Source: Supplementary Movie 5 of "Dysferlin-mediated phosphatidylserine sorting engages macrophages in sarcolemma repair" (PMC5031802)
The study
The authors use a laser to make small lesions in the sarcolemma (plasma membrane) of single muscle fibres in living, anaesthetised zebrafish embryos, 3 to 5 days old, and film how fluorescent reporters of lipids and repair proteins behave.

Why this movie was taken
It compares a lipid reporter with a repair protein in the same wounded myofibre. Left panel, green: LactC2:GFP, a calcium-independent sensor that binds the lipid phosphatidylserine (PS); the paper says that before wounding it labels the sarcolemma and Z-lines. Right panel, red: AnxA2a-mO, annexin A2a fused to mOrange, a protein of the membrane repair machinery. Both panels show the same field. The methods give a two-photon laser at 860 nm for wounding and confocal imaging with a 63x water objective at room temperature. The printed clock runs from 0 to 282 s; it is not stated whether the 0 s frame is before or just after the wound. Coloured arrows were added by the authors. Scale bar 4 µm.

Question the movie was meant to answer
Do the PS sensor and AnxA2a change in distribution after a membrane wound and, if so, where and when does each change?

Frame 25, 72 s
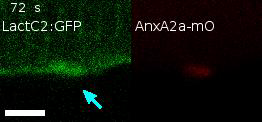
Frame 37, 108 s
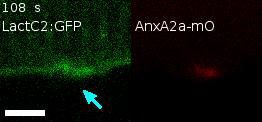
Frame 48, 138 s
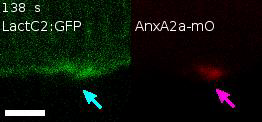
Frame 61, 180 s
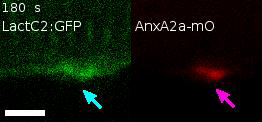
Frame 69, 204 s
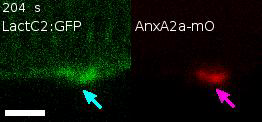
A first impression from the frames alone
The two PS lobes move apart while annexin fills the space between them, so the patch widens rather than constricts. Seen: LactC2 has two spots roughly 1.5-2 µm apart at about 36-96 s. Despite frame-to-frame scatter, they are roughly 2.3-2.7 µm apart at 204-282 s (estimated by eye). The AnxA2a streak lengthens late, from about 2.5 to 3.1 µm, and its densest part stays between the lobes. The notes record the offset but not the steady separation. Known from other work: an annexin cap with a flanking 'shoulder' of other repair components has been described in injured muscle fibres. Inference: the lobes may be the shoulders of a repair plug, and annexin-bound membrane inserted between them may push them apart. A purse-string closure would instead bring PS-rich margins together. A cluster or fold rotating in the optical section could also change the apparent spacing.

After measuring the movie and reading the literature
Healing patch on muscle membrane slowly widens
In the one wounded zebrafish muscle fibre that could be measured, two bright spots of the lipid phosphatidylserine at the annexin-rich repair patch end up a few tenths of a micrometre further apart, mostly because the spot on one side shifts; the cause is untested.

The tests that would settle this (3-D stacks, marked membrane, more fibres, annexin-deficient fibres) cannot be run on the supplied material. Everything below rests on one fibre in one optical plane.

After the laser wound the PS sensor forms two lobes and annexin A2a forms a streak. I asked whether the lobes separate and whether annexin fills the space between them.

The lobes are real: two peaks fit better than one in 8 of 9 blocks. They end further apart, but not steadily. Block fits give 1.8-1.9 µm until about frame 35, 2.1-2.3 µm in the middle and 2.4 µm at the end; only 4 of 8 successive steps rise, and the largest starts from the block where two lobes are not resolved. The later gain depends on method: 0.14 µm by fits, 0.28 by 2-D peaks, 0.37 between long averages, about 0.65 from the per-frame slope. Nearly all of it comes from the right lobe. Annexin widens from 2.4 to 3.2 µm, also by its right edge.

Extra blur draws the peaks together, brightening alone leaves spacing unchanged, and the patch is not saturated. Z-bands show slight compression late, not stretch. A rim turning in the plane is not excluded; the nearby membrane loses contrast.

'Annexin fills the space between' is half right. At most 70% of it lies between the lobe peaks, and a late second annexin peak lies near the left lobe. The outer PS extent stays near 4 µm, so widening of the PS patch as a whole is weak.

The arrangement is known: an annexin cap with a shoulder containing PS and dysferlin, and PS rings round damage in HeLa cells. The source paper plots only total intensity, though its Fig. 3a shows a PS rim round a darker centre in another fibre. The lobes are best read as a section through such a rim, which is inference.

What is left as new is a modest, mostly one-sided change in PS peak spacing in one fibre. Continued recruitment at one side explains it without pushing. That annexin drives it is untested, and no wound margin is marked, so purse-string closure is neither supported nor refuted. No other movie pairs the two reporters (0 of 4 opened); Movies 1 and 6 show patches growing, and in Movie 1 later shortening.

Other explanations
1. New PS recruited on the outer right side re-centres that peak, with no object moving (0.4; overlaps the best reading). For: right-lobe amplitude 19 to 79, left 39 to 64; one-sided shift. Against: the track looks continuous in the kymograph. Not separable here.
2. Rim or patch rotating or drifting through the plane (0.3). For: sarcolemma left of the patch loses contrast (excess 37 to 19 grey levels), which bleaching or lipid removal could also cause; single plane; moving fibre. Against: late Z-band pattern persists (r 0.89-0.97). Not excluded.
3. Plain defocus or brightening (below 0.1). Added blur brings peaks together (19.9 to 17.7 px; 23.7 to 21.7 px); doubling the excess leaves 19.6±0.9 px; no pixel in the patch box saturated.
4. Whole-fibre drift or stretch (0.05 for the late divergence). From frames 35-47 to 83-95, Z-band windows move 5.8, 6.3, 5.1, 4.1 px left to right: slight compression. Early registration is weaker: whole-field r 0.58, and one window gave -8 px against +5 to +7 elsewhere, so early drift is approximate.
5. GFP dip from annexin competing for PS or energy transfer to mOrange (0.15). For: dip ratio deepens from 0.91 to 0.72 as annexin rises. Against: dip (x 76-78) is not at the annexin maximum (x 84), and annexin has its own saddle between x 72 and 85 late.
Probabilities are not exclusive.

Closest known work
Nearest opened: PMC7409186 (keyword passages). Human myotubes with an AnxA6 cap and dysferlin at its base; it summarises mouse myofibre work (its ref. 25; not found, not read) with AnxA1, A2, A5, A6 in a cap and PS, PIP2, dysferlin, MG53, BIN1, EHD2 in the adjacent shoulder. Same: annexin core, PS flanks. Left as new: only the change in PS peak spacing with time, in one fibre.
PMC10964951 (keyword passages): PS (LactC2) enrichment and rings round laser damage in HeLa cells. Differs: cell type; no annexin passage found.
PMC8877144 (keyword passages): part of ANXA2 in the cap, much on the cytoplasmic side; fits annexin overlapping the lobes. No PS spacing in the passages read.
PMC9431694 (keyword passages): annexin A6 cap area in mouse fibres. No PS spacing in the passages read.
PMC5696365 (abstract only): annexin A4/A6 curvature and constriction for hole closure, the contrasting model.
PMC5031802: source.

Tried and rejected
Z-band registration on 5-frame blocks failed early (jumps of -14, -13 px); 7-frame windows worked from about frame 21. A simulation in a check was badly set up (15 px or nonsense for a true 21 px) and is disregarded; a check resampled real frames instead. The per-frame early mean of 1.6 µm is not trusted over block fits of 1.8-1.9 µm, and the slope it feeds may be too steep.
Movie 6 (external PS sensor, 17 px/µm): half-maximum extent along x 10 to 20 px, about 0.6 to 1.2 µm, uneven; no annexin channel; bright-field texture changes late, so focus may have moved.
Movie 1 (about 8.5 px/µm): AnxA2a width 6 to 29 px by frame 130, then down to 17-18 px; near display saturation at frames 60-120.

